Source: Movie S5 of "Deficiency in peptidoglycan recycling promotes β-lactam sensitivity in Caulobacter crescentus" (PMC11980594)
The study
The authors examine how the bacterium Caulobacter crescentus recycles fragments of its peptidoglycan cell wall, and whether this matters for its response to β-lactam antibiotics. They compare wild-type cells with mutants lacking recycling-related genes, including sdpA, which encodes a soluble lytic transglycosylase (a cell wall-cleaving enzyme).

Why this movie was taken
It is one of six time-lapse movies pairing wild type and the sdpA deletion mutant under three β-lactams (ampicillin, cephalexin, mecillinam). This one is wild-type strain CB15N with mecillinam at 15 µg/mL. Overnight cultures were diluted in PYE medium, grown for 2 h at 30°C, then placed on a PYE agarose pad containing the drug and imaged at 30°C for up to 12 h. Single panel, greyscale, apparently DIC transmitted light; no fluorescent marker. The frame interval is not stated, and no clock or scale bar is visible in the frames supplied.

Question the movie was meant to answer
How do the growth, division and shape of wild-type cells behave over time in the presence of mecillinam?

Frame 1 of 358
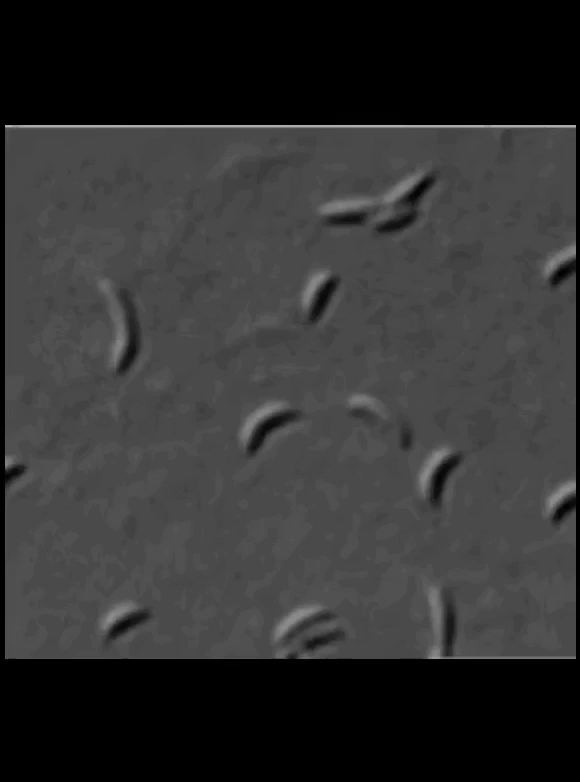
These wild-type Caulobacter cells still have the slender, curved-rod shape their wall-building machinery normally maintains, so mecillinam has not yet visibly changed them. The peptidoglycan wall holds that shape against turgor. From other work, MreB guides an elongation complex containing the transpeptidase PBP2, FtsZ directs constriction at midcell, and crescentin filaments along the inner curve bend the cell. Growth also requires enzymes that cut the mesh, including lytic transglycosylases such as SdpA, whose released fragments can be imported and reused. Division normally yields a stalked cell and a smaller swarmer cell, though stalks are not resolved here.

Mecillinam preferentially acylates PBP2, so the expected weak point is elongation and width control rather than septum formation itself. Wild-type cells also carry the β-lactamase BlaA, and recycling may affect how well they withstand the drug. The movie tests whether they can keep growing, dividing and holding their shape.

The cells are sparse, with smooth outlines and fairly even widths, and none is obviously bulging or lysed. Short crescents sit among longer cells, including one near the left edge that is probably predivisional, as expected of an unsynchronised culture. The faint, interrupted arc near the centre could be a late-dividing cell or one partly out of focus.

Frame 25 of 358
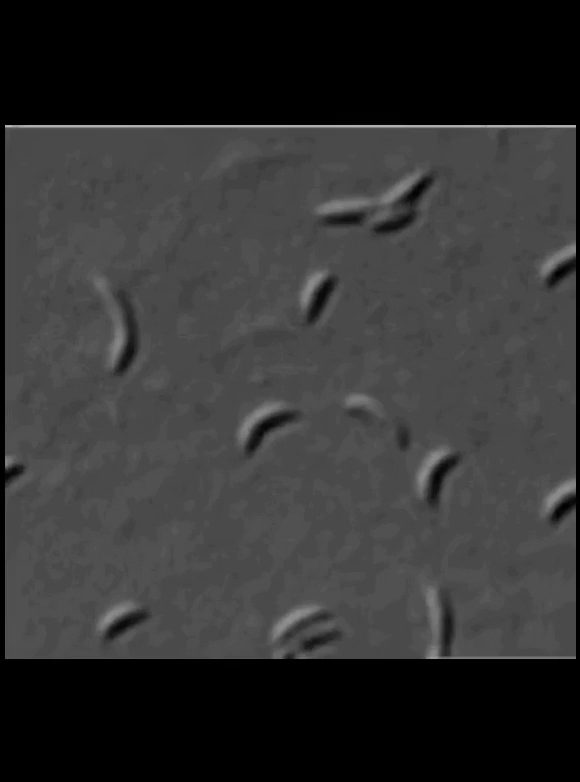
The cells keep their shape and have grown only slightly, as expected because very little time has passed. Each camera image is held for about 15 frames, so frame 25 shows just the second or third real step of growth at most; here only one image update has occurred since the start. The short crescents look nearly unchanged, none has divided, bulged or lysed, and the long cell on the left extends slightly at its fainter end, although a small focus change there could look the same. The whole field has shifted slightly together, so that movement is drift rather than motility.

The elapsed time is uncertain. This movie holds 25 images, whereas the cephalexin and mutant mecillinam movies hold about 71 each. If those cover the 12 h, images are about 10 min apart and this step is too short for much growth; if these 25 images cover 12 h, it is about 30 min. A quiet start therefore says nothing yet about mecillinam. Shape would probably respond late in any case, because the existing peptidoglycan holds its form until new wall is inserted. The two parts of the interrupted arc have not moved apart, so there is no sign of a division being completed there.

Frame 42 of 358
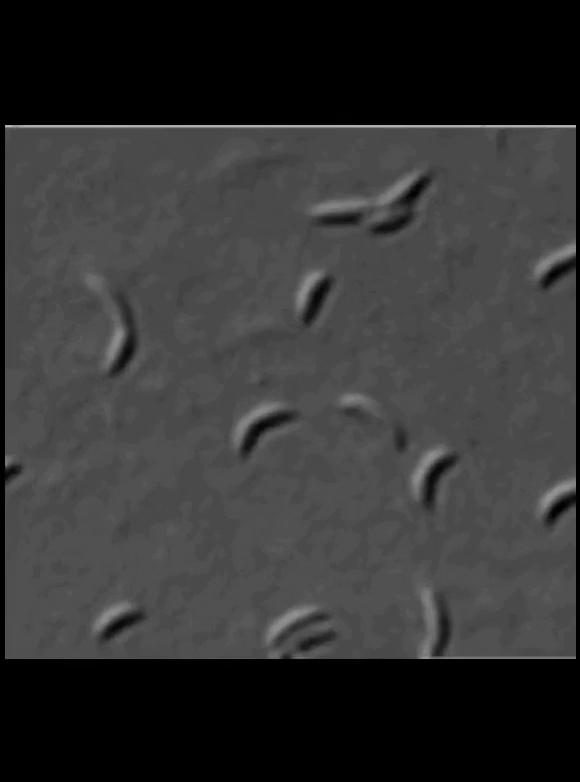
The cells are now inserting new wall. After allowing for the shared drift, the long cell on the left has reached further at its fainter end, and the left member of the upper cluster and several crescents are slightly longer; the area the cells outline has risen by nearly a tenth over two image steps. This continued extension makes real growth a better explanation than focus alone for the earlier hint in the left cell. Widths still look even, so the new wall is being added mainly along the length rather than as bulges.

Mecillinam has therefore not stopped elongation. PBP2 may be only partly inhibited so far, or other synthases may be supplying wall, including the FtsZ-dependent midcell growth that continues in *Caulobacter* when PBP2 is inhibited [PMC8429850]; BlaA may also be limiting the dose.

The left cell now bends more sharply near its middle, and the long cell at the lower edge has also become more bowed. The sharper bend could mark a developing division site, or growth against the pad, but no constriction is clear and no daughters have separated. The interrupted arc has not changed.

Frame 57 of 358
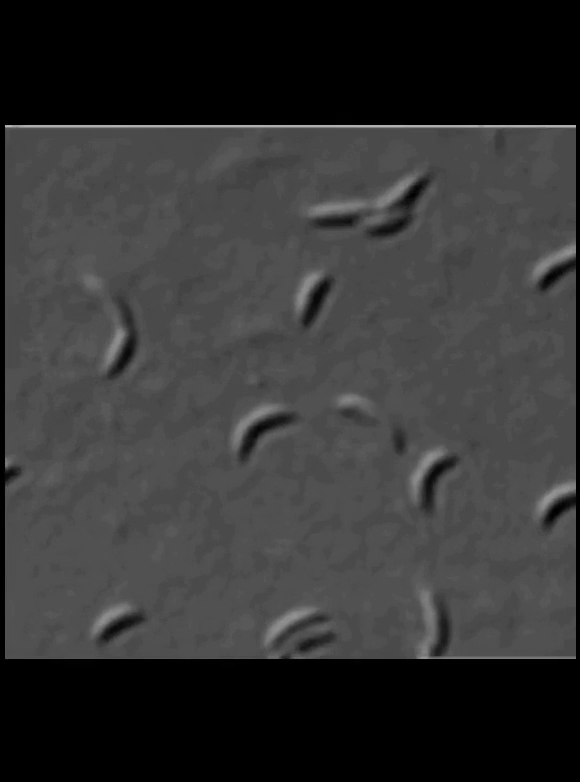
The cells are still adding wall along their length, with no sign yet that width control is failing. Beyond the small shared drift, the left and lower members of the upper cluster have each extended by a sliver, as has the crescent right of centre at its lower end. The short central cell has lengthened too, and is now nearly a tenth longer than at the start. None has visibly bulged, divided or lysed, so any PBP2 inhibition is not yet overwhelming the remaining wall synthesis, or too little new wall has been added to show it.

The left cell's upper arm now fades between its tip and body. This need not be constriction: DIC loses contrast where a cell runs along the shear direction, and this arm lies roughly that way. The same applies to the gap in the central arc, so I would revise the earlier suggestion of late division: it is probably one long, curved cell.

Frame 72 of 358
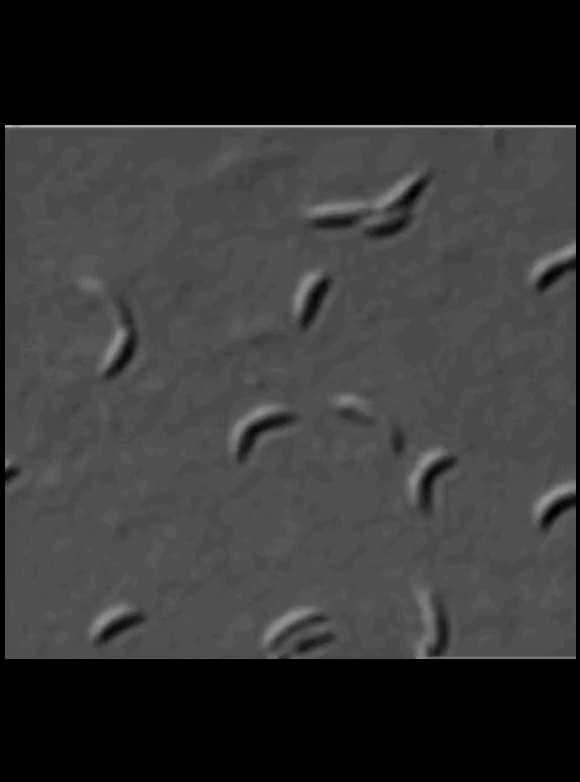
The cells are intact and still growing by a small step per image. Beyond a slight shared drift, the left cell's fainter tip reaches a little further outward, several crescents gain a sliver, and the short central cell is now about 13% longer than at the start. Widths remain even, so the new wall continues to go into length, and no cell has divided or lysed.

Only five image steps have passed, so the absence of division does not show that growth is held back. At about 10 min per image, which the companion movies suggest but nothing here proves, this would be under an hour. Wild-type *Caulobacter* perfused with PYE at 31°C divides about every 73 min [PMC4894450], so even unhindered cells need not have divided yet. Mecillinam may be slowing PBP2-dependent insertion, but this stretch cannot separate that from ordinary growth on a pad.

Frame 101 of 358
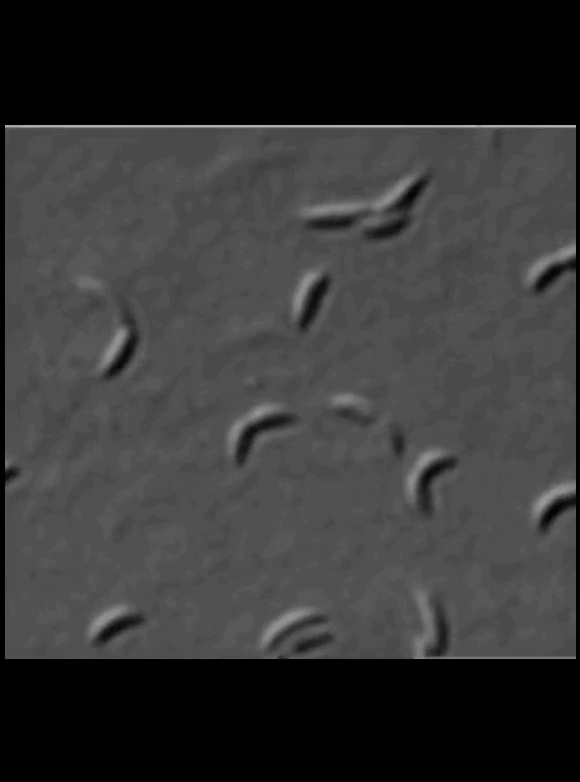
The cells are still elongating, and some may now be starting to constrict near midcell. The left member of the upper cluster reaches a little further outward, and the crescent left of centre extends at its lower end. The short central cell has grown steadily in every image and is now about a fifth longer than at the start, so even the smallest cell in the field is making wall throughout.

The left-of-centre crescent has gradually become more angular at mid-length, and the upper cell at the right edge now has a slight notch along its inner side. The upright long cell at the lower edge has kinked sharply near the border of the view. FtsZ-directed synthesis at future division sites could produce all three, and mecillinam should largely spare the septal transpeptidase. Uneven growth along a curved cell, or bending against the pad, could look similar, and no daughters have separated.

Widths remain even and no cell has lysed. With only six image steps elapsed and no clock, the lack of a completed division does not by itself indicate slowed growth.

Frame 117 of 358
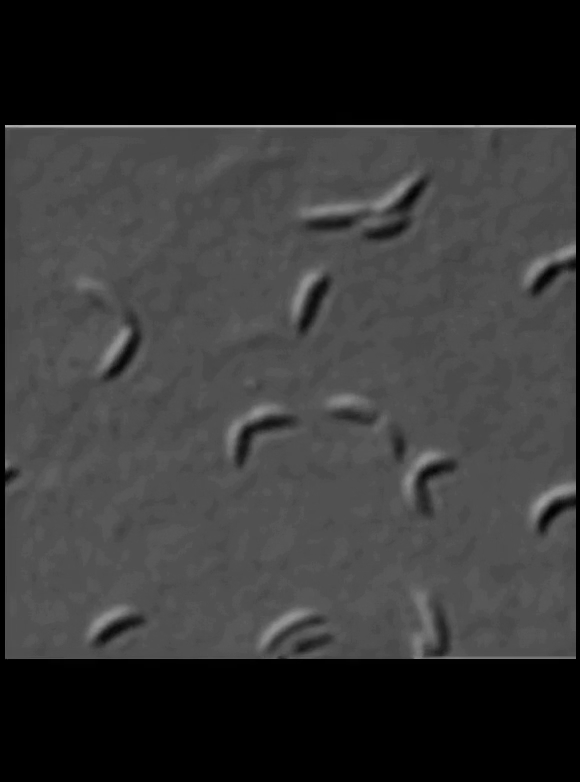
Several cells now appear to be constricting near midcell, so the FtsZ-directed division machinery probably still works while mecillinam presses on PBP2. The notch in the upper right-edge cell has deepened gradually, and the crescents on either side of the central arc have changed from smooth curves to straighter arms meeting at an angle. Inward septal growth at the bend would produce this, and the steady change in several cells makes chance bending against the pad less likely, though not excluded.

The central arc also has straighter, clearer arms meeting at a distinct kink, so I would partly restore the division reading set aside at frame 57: it is probably one long predivisional cell whose gap may mark a constriction, with DIC orientation or focus exaggerating it.

Elongation continues alongside: the short central cell gains about 7% over these two image steps. Widths stay even, with no bulging, lysis or clear daughter separation. The cells therefore appear to be progressing through the division cycle rather than being arrested.

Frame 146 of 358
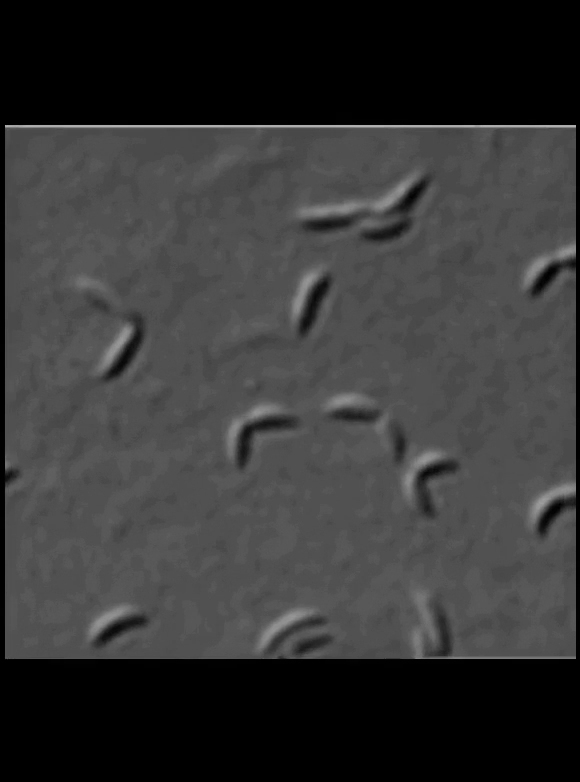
Constriction is becoming more convincing in several cells, so septal wall synthesis probably continues alongside elongation. The left cell has gradually changed from a tapering curve into two straighter arms meeting at a narrow junction, where its body now ends in a rounder shoulder. The crescent left of centre now has an indentation on its outer side as well as its sharp inner angle. Bending alone would not readily narrow a cell from both sides, whereas FtsZ-directed ingrowth would. The fading in the left cell that I put down to DIC at frame 57 is therefore probably at least partly a developing division site.

The central arc's arms have also straightened slightly, but no daughters have clearly moved apart. The upright cell at the lower edge has folded so that a short second limb now lies beside it, though its bend sits at the border of the view and a separation there cannot be judged. Completing division requires cutting the shared septal wall; the movie cannot tell whether synthesis or cutting sets the pace. The short central cell is now a third longer than at the start, with no lysis or obvious widening in the field.

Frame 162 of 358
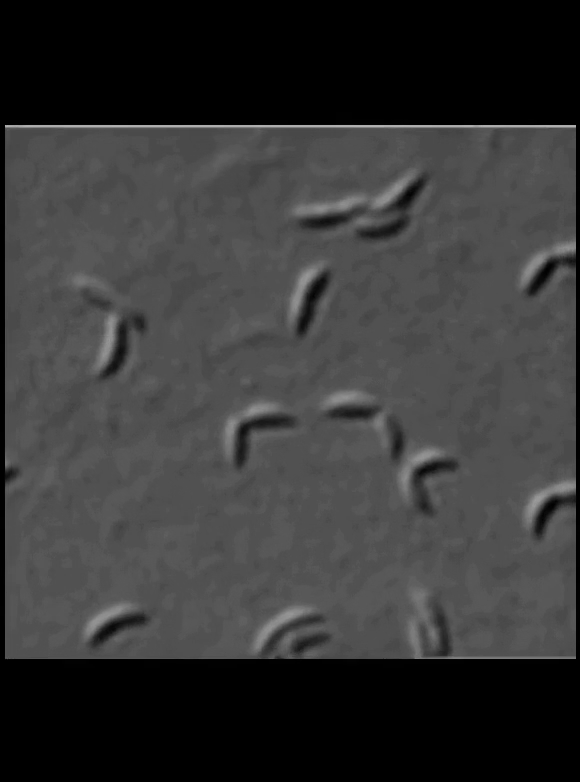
The left cell has apparently divided, the first clear completed division within the view, so mecillinam has not blocked septum formation or the final wall cutting. In a single image step after the previous note, its lower half swung about its far pole so its near end now lies under the upper arm, whose own end projects past it as a blunt nub; the pair shifted only slightly in the next image. Two ends lying side by side mean the halves are no longer joined end to end. Both keep their contrast and outline, arguing against lysis. The swing fell between two images, so its speed is unknown. Growth against the pad may have pushed the halves aside once hydrolases weakened the last septal link; that mechanism is a guess.

This supports reading the other angular cells as predivisional, though none has separated. The short central cell now shows a faint waist, possibly an early constriction, and the left member of the upper cluster has gained a shallow step about two-thirds along, probably another. Elongation continues, the central cell adding about 7% over two image steps, with no clear bulging.

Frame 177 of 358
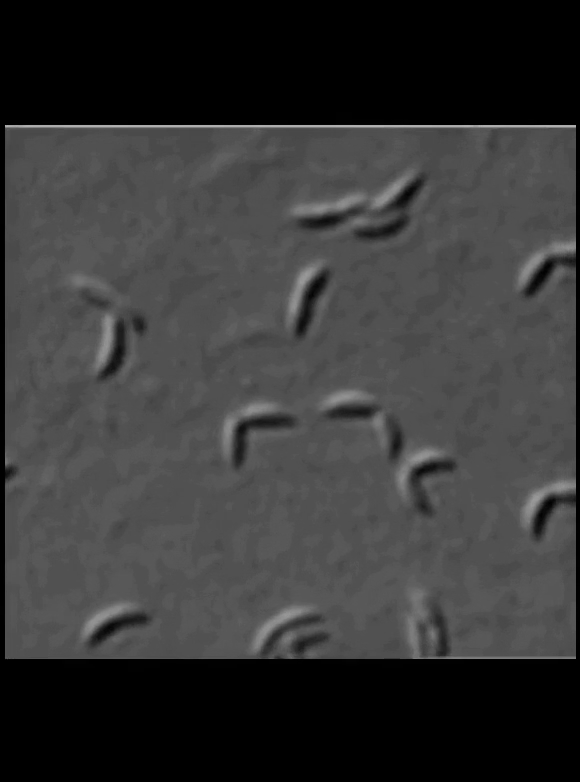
The cells are moving further into division, with no new separation in this one image step. The left cell's two halves have held their new positions, with the blunt end of the upper one now standing slightly clearer of the lower one. This supports a completed division, and the stable outlines show that both daughters have kept their envelopes.

The short central cell's waist is a little more distinct, so septal wall is probably being inserted there too. This cell is now nearly half again its starting length, so it has elongated steadily on the way to constriction; elongation and septation are running together, and nothing here shows mecillinam selectively stalling the former. The left member of the upper cluster also shows a clearer waist.

The central arc and the other angular cells remain joined at their bends, with no daughters released. No cell has bulged or lysed.

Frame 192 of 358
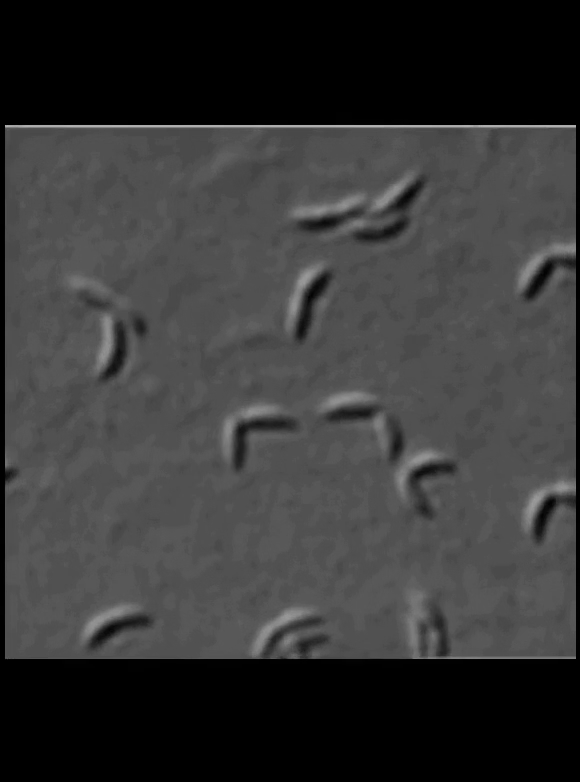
The short central cell is moving further into constriction, and now starts to bend at that site as the other angular cells did earlier. Its waist has gradually sharpened into a shallow kink between two straighter arms. It lengthened by no more than a sliver in this single image step, but is about half again as long as at the start, so it reached this stage by growing. Because this cell was fairly straight beforehand, the kink supports the view that these angles develop at division sites rather than simply exaggerating the original curve. FtsZ-directed wall synthesis there, perhaps slightly uneven around the circumference, could produce both the narrowing and the bend.

The left cell's daughters remain intact, and the upper one seems to reach slightly further outward at its faint tip, a hint that it still makes wall after division. The lower crescent at the right edge is also becoming angular. The other angular cells stay joined and nearly unchanged. Thirteen image steps in, no cell shows clear bulging or lysis: the envelope is holding while the cells grow.

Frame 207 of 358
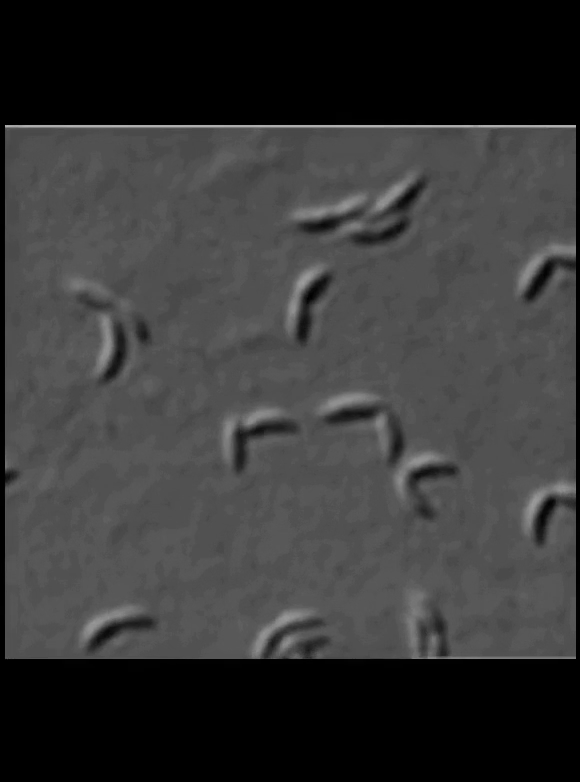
A second cell has apparently divided, so septal closure and wall cutting still work under mecillinam. In the crescent left of centre, the upright arm now ends in its own blunt tip above where the other arm meets its side, as expected of daughters that have slipped past each other rather than a continuous bent cell. Both keep their outlines, arguing against lysis. The short central cell has a sharper waist and kink, so it is probably nearing separation too.

Growth continues in divided and undivided cells alike: the nub of the left cell's upper daughter reaches further, and the lower-left crescent is slightly longer and beginning to angle at mid-length. The area outlined by the cells in full view is now about 1.5 times that at the start. The slip occurred within one image step, so this movie cannot say how fast the daughters let go.

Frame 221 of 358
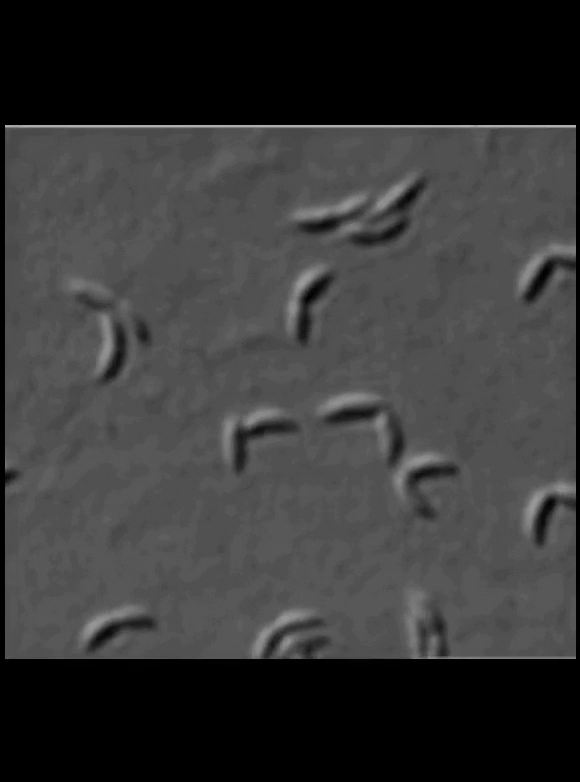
The cells have not visibly changed, because no new camera image was shown between the previous note and this one: the same image is still being held. The short central cell keeps the same bend and its arms remain end to end, so it cannot yet be called divided, and the left-of-centre pair and the left cell's daughters hold the same positions. The hold says nothing about whether growth or septation paused.

The state it preserves is informative. Separated daughters and constricting cells lie side by side in an unsynchronised field, and all keep firm outlines and even widths, so the envelope is intact at each of these stages of division under mecillinam. No cell is clearly bulging or lysed.

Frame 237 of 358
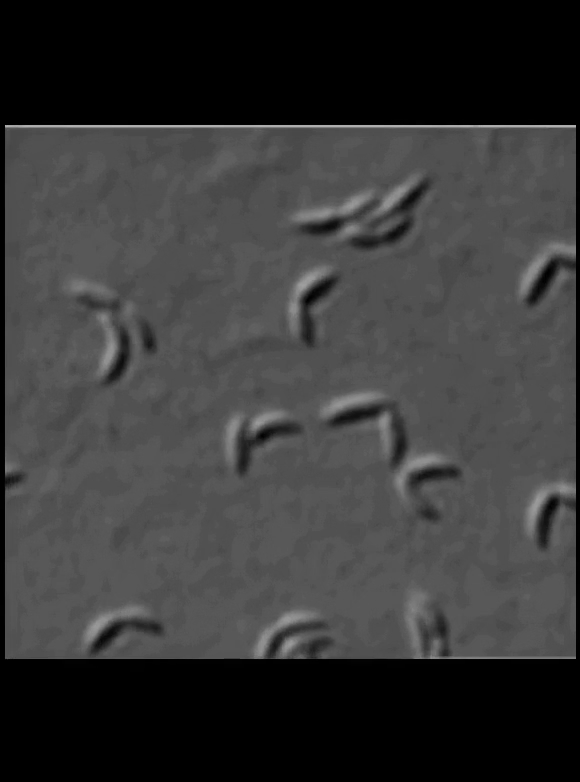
The cells are advancing septation in the upper cluster. The lower member's smooth curve has given way to a narrow break between two short, straighter segments, and the left member's shallow waist has opened into a clear dip, its far segment now set at an angle. The lower-left crescent has also gone from a bowed outline to two arms meeting at an angle. FtsZ-directed constriction at different stages would explain this spread in an unsynchronised population.

The short central cell bends further but stays joined. The left-of-centre pair now shows a clearer boundary where one daughter's end meets the other's side, supporting that division. The left cell's lower daughter is starting to bend near its upper end.

The nub of the left cell's upper daughter has lengthened again and now looks like a second arm, set at an angle to the first. That daughter is probably still elongating, and may be approaching another division, although a separate short cell there cannot be excluded. No cell is clearly widened or lysed.

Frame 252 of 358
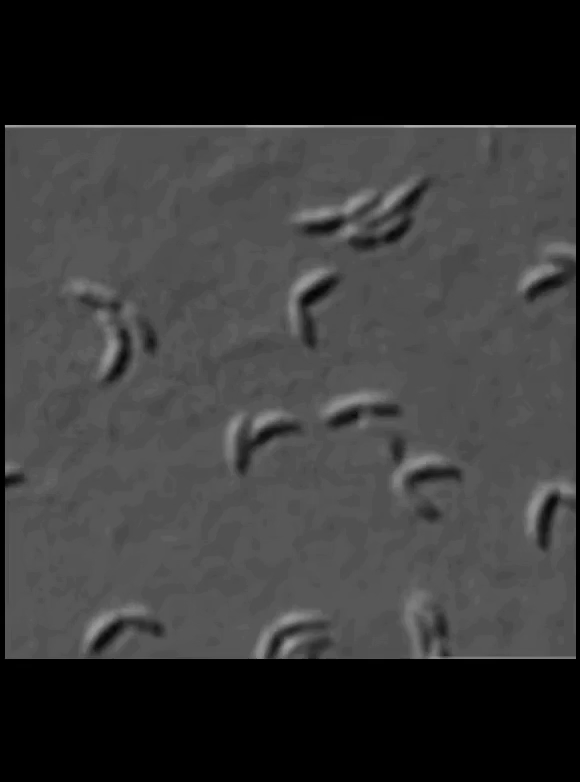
Two more cells have apparently completed septal cutting, so division is still proceeding under mecillinam. The upper right-edge cell no longer forms a simple bend: one arm has swung flatter and the other now lies above it, as expected of daughters that have slipped past each other.

The central arc has also come apart at its kink. Its flatter daughter now ends freely, bows, and shows a break at mid-length that could be a new constriction. The steeper daughter has probably pivoted about its far pole, as the left cell's lower half did, so its near end lies beneath its sister: a faint outline runs from under the break to the short dark streak beside the neighbouring crescent. In that position it lies near the DIC shear direction, which would drain its contrast, so the change is better read as movement than as lysis.

The lower member of the upper cluster shows a clearer gap, consistent with continued septation, while the short central cell stays joined. Widths elsewhere remain fairly even.

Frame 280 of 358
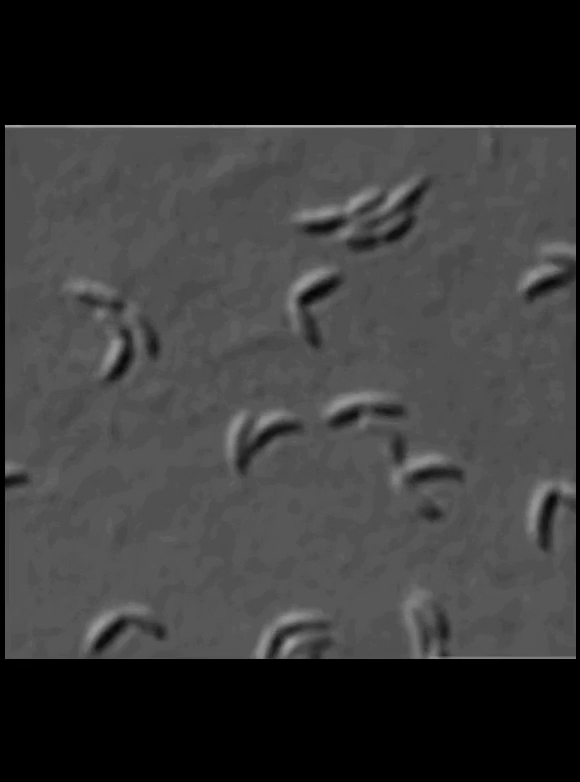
The cells are still adding wall and finishing divisions. The cell at the left edge has extended further into view, the nub of the left cell's upper daughter has lengthened again, and the central arc's flatter daughter reaches slightly further while keeping its mid-length break. Daughters are therefore probably still growing after division.

The crescent right of centre has probably separated at its bend: its upper arm now reads as a distinct rod, while the lower arm is a faint outline with a dark end. The left-of-centre pair also shows a clearer cleft, and the short central cell's lower arm swings a little further outward though still joined. The left cell's lower daughter shows a growing break near its upper end.

The arc's steeper daughter persists as a streak with a faint outline reaching under its sister, which fits a living cell lying near the DIC shear direction better than lysis; the faint lower arm of the right-of-centre crescent probably has the same cause. Widths remain fairly even, with no clear bulging.

